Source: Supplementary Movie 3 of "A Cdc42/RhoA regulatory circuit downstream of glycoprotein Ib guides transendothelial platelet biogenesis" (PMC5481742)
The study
The authors ask how small GTPases and a platelet adhesion receptor control where megakaryocytes (the large bone marrow cells that make platelets) sit relative to marrow blood vessels (sinusoids), and how platelets are delivered into the blood, using mutant mice, antibody blockade and imaging.

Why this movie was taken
It is one of several intravital two-photon recordings of the skull bone marrow of anaesthetised mice lacking RhoA in megakaryocytes and platelets; wild-type mice were filmed separately. Green is injected Alexa Fluor 488 anti-GPIX antibody, which labels megakaryocytes and platelets. Red is injected 2 MDa tetramethylrhodamine dextran, which marks the inside of blood vessels. Single panel, 360 frames; the printed clock runs from 00:00 to 29:55 min, so about 5 s per frame. A scale bar is drawn without a printed length; the matching still figure uses 50 µm, so that value is probable but not confirmed here.

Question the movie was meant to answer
Where are RhoA-deficient megakaryocytes relative to the marrow vessels, and what do they do over about half an hour?

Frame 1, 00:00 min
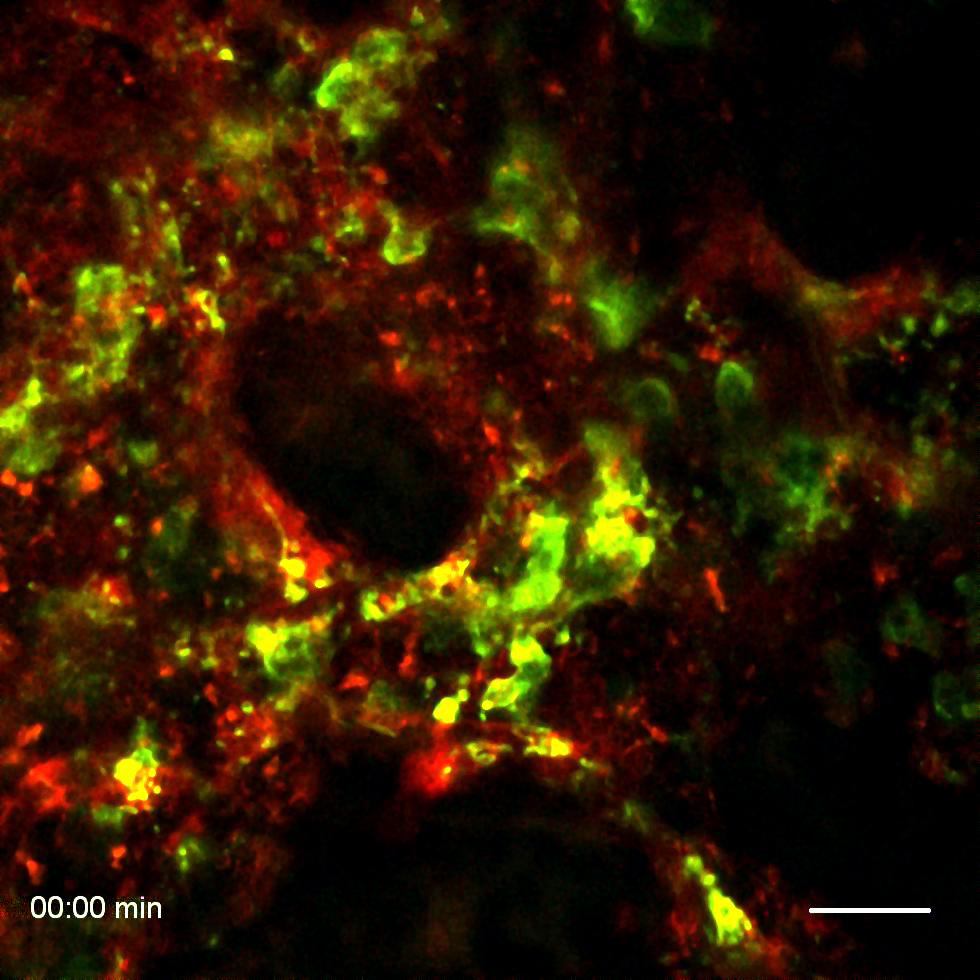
Megakaryocytes make platelets at the marrow's sinusoids, thin-walled venous channels lined by endothelium. They normally stay outside the lumen and push proplatelet extensions through the endothelium, where flowing blood helps release platelets. RhoA drives actomyosin contraction through its effectors and, with Cdc42, shapes the cell's cytoskeletal polarity. The platelet adhesion receptor in question is GPIb, whose complex includes GPIX, so the anti-GPIX antibody marks the lineage's surface. These megakaryocytes lack RhoA, and the movie tests whether they still respect the vessel wall and how they move or shed material.

At the start, many GPIX-positive cells are scattered through the marrow. A few are rounded, with label at the rim and a dim interior, as expected for surface staining. Others are elongated, lobed or clumped, with small GPIX-positive bodies nearby that could be fragments, platelets or sections of protrusions. Several of the brightest lie along dextran-rich bands bordering a large unlabelled area, probably bone, and their signal overlaps the dextran. That fits megakaryocytes against or inside sinusoids, but one optical view cannot separate the two. Dextran also forms scattered spots, perhaps taken up by phagocytes or endothelium, so the vessel outlines are incomplete. Whether any cell is moving or shedding cannot yet be judged.

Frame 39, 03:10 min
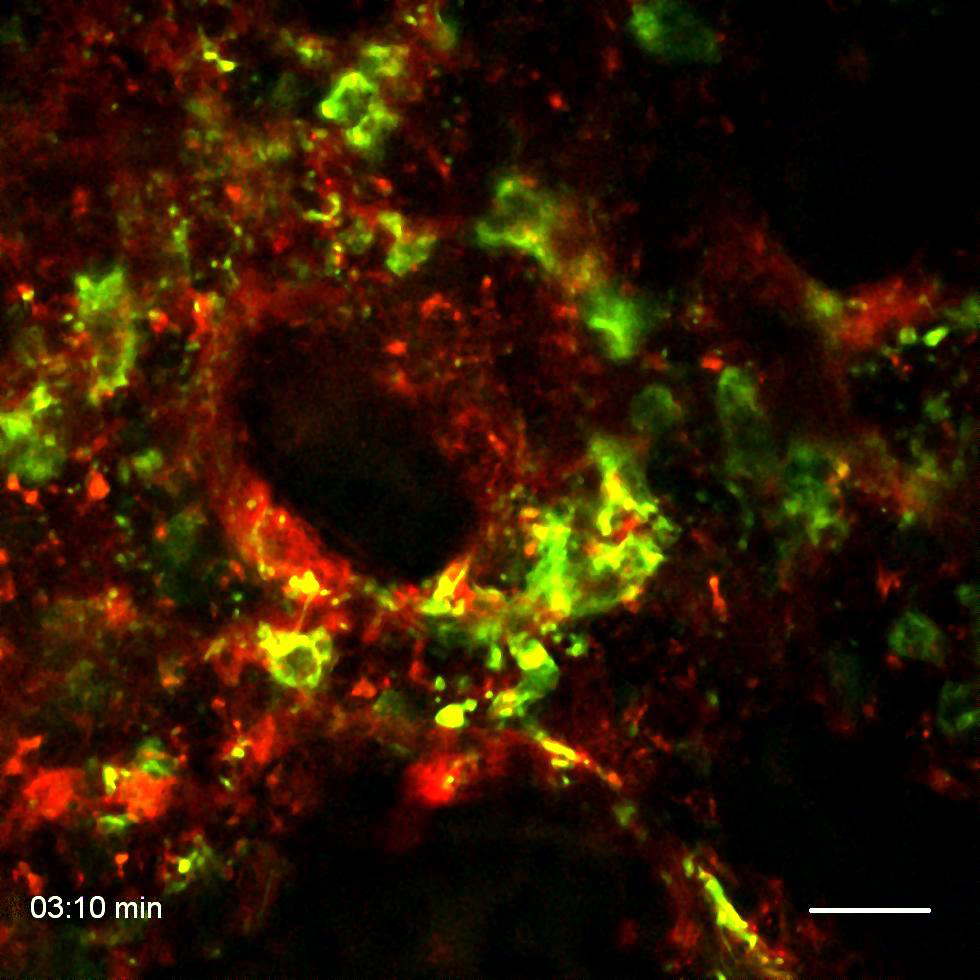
Thin GPIX-positive strands, probably proplatelets or proplatelet pieces, come and go between one megakaryocyte beside the oval unlabelled area and the neighbouring dextran-rich channel. Over the first minute and a half the cell's GPIX outline resolves into a rounded rim around a dim interior. At 01:55 to 02:05 a kinked strand arches from its edge along the vessel margin, at 02:40 thinner ones curve through the channel, and at 03:10 a short, straight one joins the cell to a bright GPIX-positive clump in the dextran band. Between these moments, as at 02:45 to 02:55, no strand is seen, and each lasts only about 5 to 15 s. They are therefore more likely to be several short-lived strands swept by moving blood, some perhaps tethered to the cell, than one process growing and changing course. In megakaryocytes generally, microtubules elongate proplatelets, so losing RhoA's contractile drive need not prevent extension.

No release from this cell is visible, and whether any strand crosses the endothelium is unresolved. The channel's dextran dims and then brightens, which could reflect flow or depth. Most megakaryocyte bodies stay in place, so the rapid changes involve processes and small GPIX-positive bodies rather than migration of whole cells.

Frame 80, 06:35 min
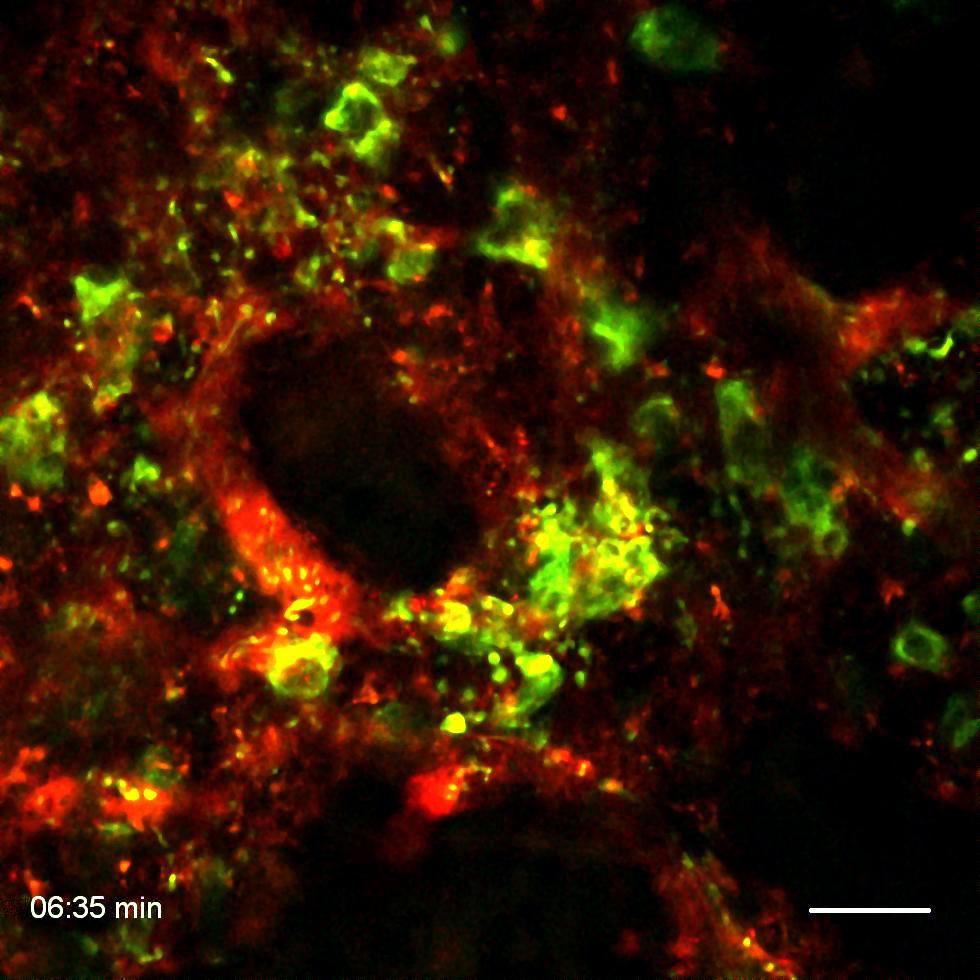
A long GPIX-positive ribbon lying along the lower vessel, probably a large proplatelet or megakaryocyte fragment, breaks up over about two minutes. It is still a single piece, roughly 25 µm long if the bar is 50 µm, at 03:35. It curls into a loop by 04:15, parts into two pieces by about 04:40, and the looped piece is reduced to dots by 05:20; the remainder then dwindles and is almost gone by 06:00. Slender strands sweep past at 05:00 to 05:20, so blood is moving there and probably pulls the pieces apart, as flow does to proplatelets in other marrow studies. Dextran in the same vessel and GPIX signal in distant megakaryocytes hardly change meanwhile, so a focal shift does not explain the loss. The parent cell is not seen, and a loosening platelet clump is possible.

The sinusoid beside the oval unlabelled area also fills with small GPIX-positive bodies, most likely platelets or proplatelet fragments. The bright clump beside the megakaryocyte there splits into curved pieces by 03:45, mostly absent by 04:20. Dextran strengthens from about 05:40 and a cluster of dots gathers by 06:35. They could come from upstream, since the megakaryocyte itself keeps its position and outline.

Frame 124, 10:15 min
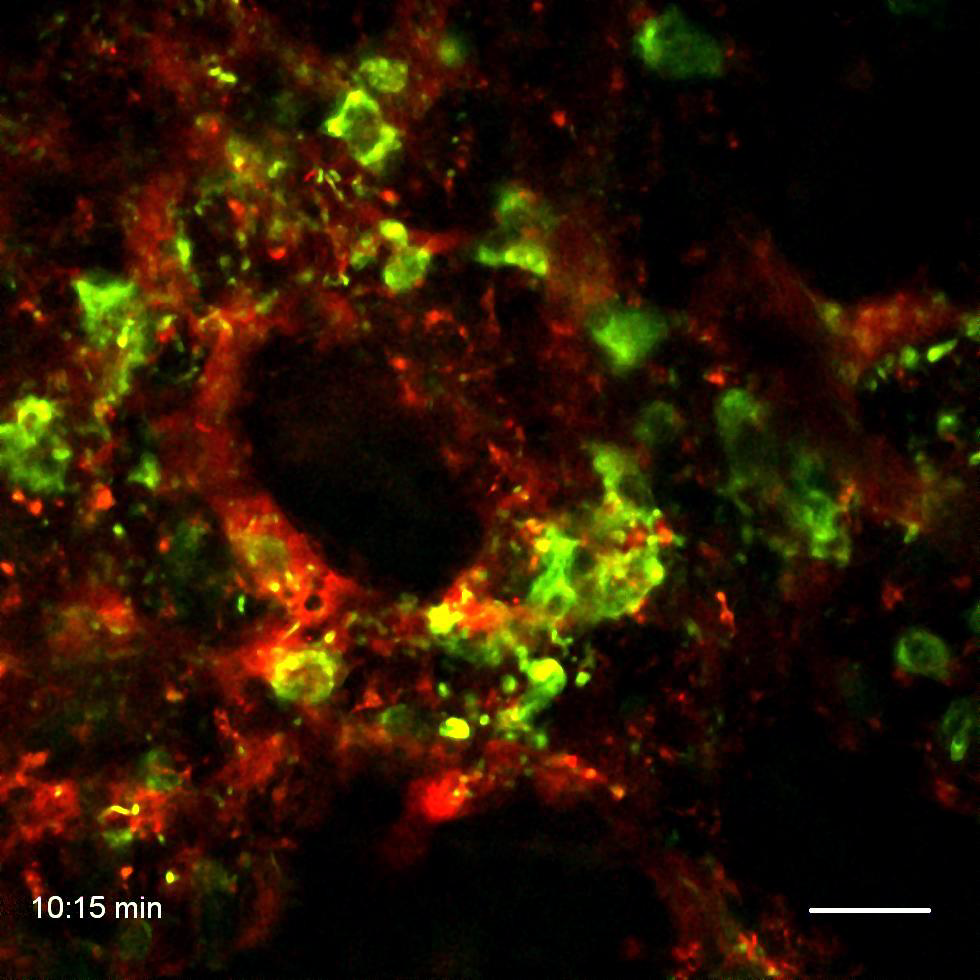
The sinusoid beside the oval unlabelled area still carries small GPIX-positive bodies, probably platelets or proplatelet fragments. They shift and change number from 06:35 to 09:40 without clearing, which fits slow or intermittent flow, though at this sampling none can be tracked as one object. Small round gaps in the dextran, about 7 µm across if the bar is 50 µm, appear near the megakaryocyte in changing number and place, as expected if unlabelled blood cells exclude plasma.

By 10:15 a dim, rounded GPIX-positive body occupies the channel where bright dextran lay at 09:40. A faint GPIX glow is already there when dextran weakens at about 08:15 to 08:40, and the body becomes clear around a small tissue shift at 09:55 without sliding in from either side. A cell already in the lumen and just outside the imaged depth is therefore likelier than one entering now, and nothing shows it crossing the wall.

From about 08:25, dextran is also stronger beside the large GPIX-positive cluster, suggesting that it borders a plasma-filled space. The cluster and most megakaryocyte bodies hold their positions, so loss of RhoA has not visibly set them migrating over these ten minutes.

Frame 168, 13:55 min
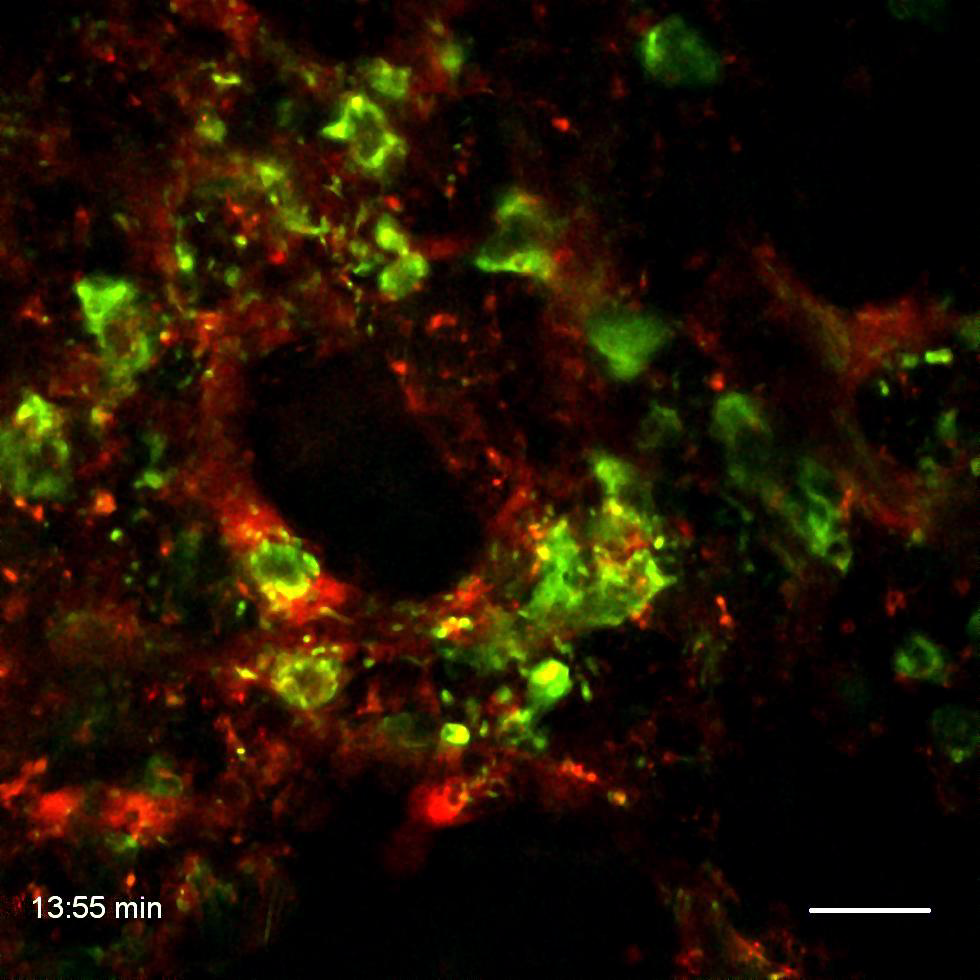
A megakaryocyte-sized cell now lies in the dextran-filled channel beside the oval unlabelled area, supporting the idea that a RhoA-deficient megakaryocyte can sit within a sinusoid. The dim body noted at 10:15 gradually brightens into a GPIX-positive rim around a darker interior, which favours an intact cell over a fragment. It shifts along the channel toward the megakaryocyte just outside, mainly between about 12:20 and 13:15, by roughly 5 to 10 µm if the bar is 50 µm, then pauses. That neighbour holds its place, so tissue drift alone is unlikely, although the rim is still sharpening and a changing focal plane could exaggerate the shift.

Bright dextran borders the cell on both sides along the channel, as expected if it partly plugs the lumen. Flow probably nudges it while adhesion or the narrow vessel holds it, but its passage through endothelium was not seen. Thin, curved GPIX-positive strands appear between the two cells at 12:40 and others at 13:20, each lasting only seconds, and they are mostly gone by 13:55; they could be proplatelet pieces in passing blood, from either cell or upstream.

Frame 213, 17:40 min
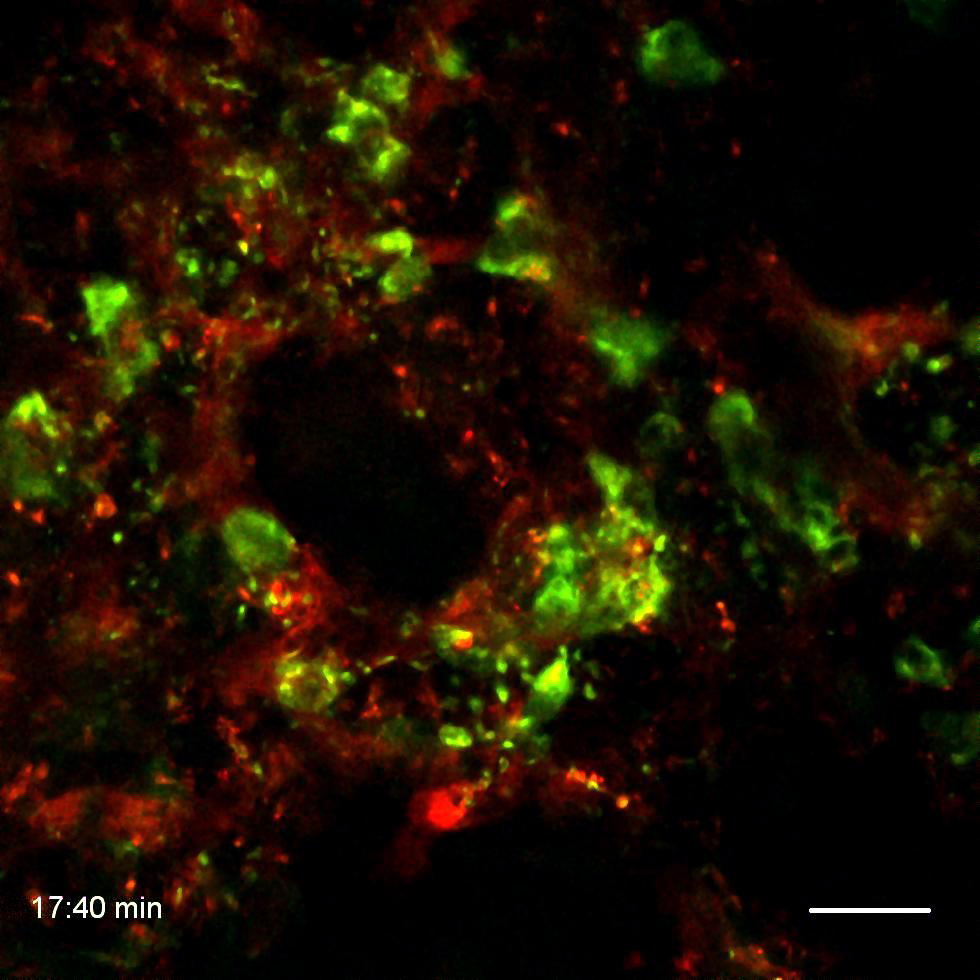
The megakaryocyte in the sinusoid beside the oval unlabelled area reverses and moves along the channel away from the megakaryocyte just outside, which stays put. The gap between them widens by roughly 10 to 15 µm if the bar is 50 µm: quickly until about 14:45, with a small slip back by 15:05, then slowly and steadily to 17:40. In wild-type skull marrow, megakaryocytes are almost sessile and mostly wobble in place (PMC5527048), so such displacement along a plasma-filled channel suggests a loosely held cell in the lumen. Free blood flow would carry a cell away within seconds, and a single steady push does not fit the change of direction. Changing flow or pressure acting on a wedged or adhering cell is likely, although active crawling is not excluded.

Dextran-rich plasma occupies the space it leaves. Small GPIX-positive bodies gather there by 14:30 and 15:10, then thin out. They may be platelets held in slow flow beside a partial plug; the cell does not visibly shrink, so nothing shows that it shed them. Its dark interior fills with label by about 16:25, probably because the focal plane now cuts nearer its surface or the cell has turned. Most other megakaryocyte bodies hold position, so this displacement is local rather than general migration without RhoA.

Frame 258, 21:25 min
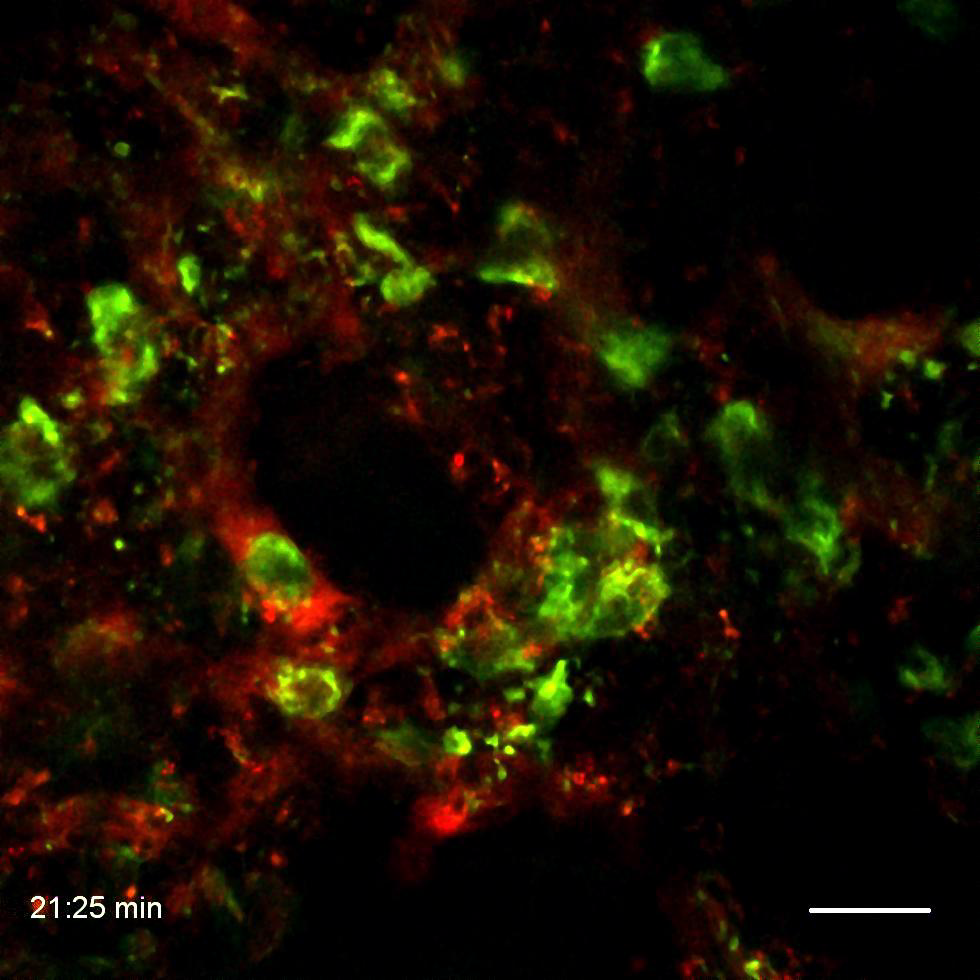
The megakaryocyte in the sinusoid beside the oval unlabelled area creeps a few more micrometres away until about 19:00, then returns toward the megakaryocyte outside. The return is abrupt: the whole tissue jolts at 20:25 to 20:30, and over the next 40 s or so the cell slides back roughly 12 µm if the bar is 50 µm, while its neighbour and a distant megakaryocyte barely move apart. A loosely held cell, freed or pushed as pressure, flow or tissue movement changes, seems likeliest, though crawling remains possible. Strong dextran now borders it at both ends, again fitting a lumen it partly plugs.

On the far side of the oval area, a rounded megakaryocyte extends a thick, finger-like protrusion, which lengthens from about 17 to 29 µm. Part of this precedes the jolt, so it is probably real extension; in other marrow, megakaryocytes enter sinusoids mostly as large protrusions (PMC6211653).

Long, curved GPIX-positive strands, up to about 50 µm, lie in the channel and toward the large cluster at 17:55 to 18:20. They rearrange within seconds and are mostly gone by 18:55, probably proplatelets or pieces streaming in blood. Small GPIX-positive bodies linger beside the lodged cell until about 20:50 and have largely cleared by 21:25, perhaps washed away; their source is not visible.

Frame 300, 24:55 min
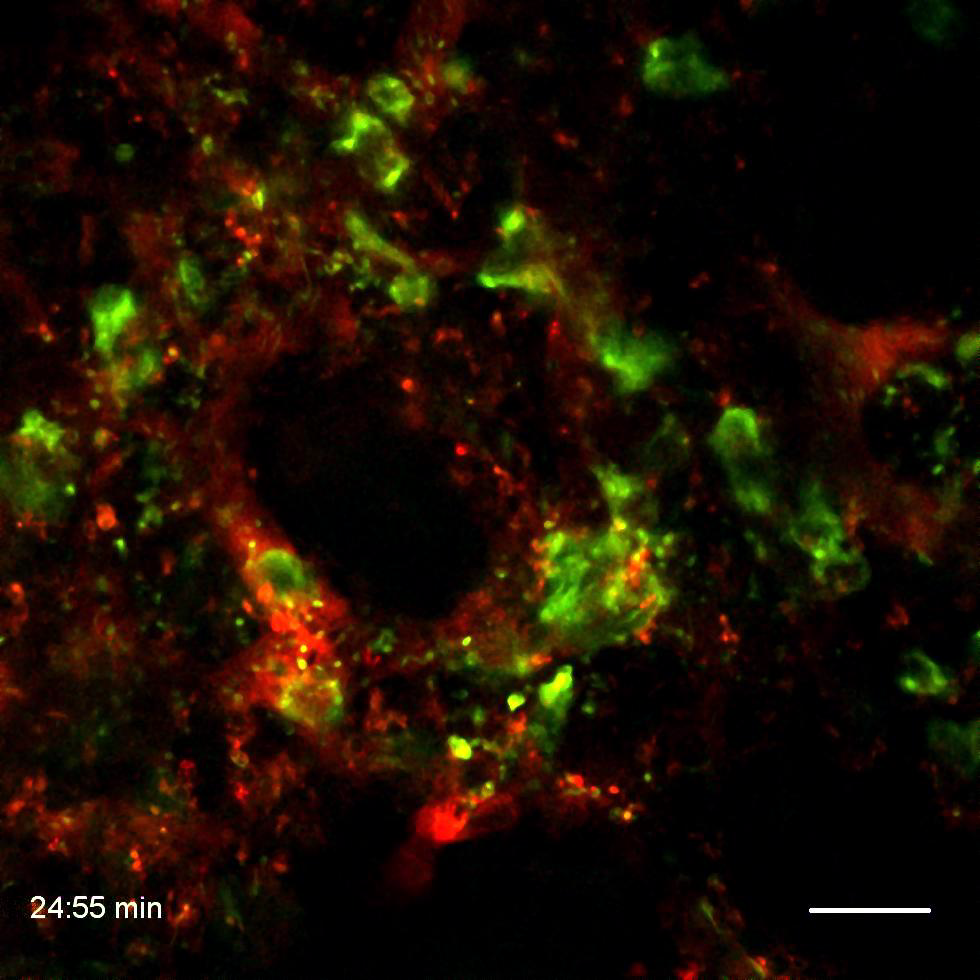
The megakaryocyte in the sinusoid beside the oval unlabelled area stays lodged, ending the back-and-forth movement of earlier minutes, while small GPIX-positive bodies collect in plasma at its end facing the neighbouring megakaryocyte. A few bodies there at 22:00 are largely gone by 22:35. Short strands lie against the neighbour at 23:10, then dots reappear from 23:45 and are numerous by 24:55. They are probably platelets or proplatelet fragments caught in slow flow beside a partial plug. Local shedding is possible, but no body is seen detaching from either cell.

The rounded megakaryocyte on the far side of the oval area keeps drawing out its protrusion, now straight and about 35 µm long if the bar is 50 µm, while its body stays put, as expected for a cell extending rather than migrating.

From 24:30 the tissue lies at a different depth: the lodged cell's profile becomes smaller, distant megakaryocytes change outline and dextran spots sharpen together, so shrinkage by platelet release is a poor explanation. Dextran now also reaches the neighbour and overlaps its dimmer rim, so my description of that cell as outside the vessel is less certain; it may border or partly occupy the same lumen.

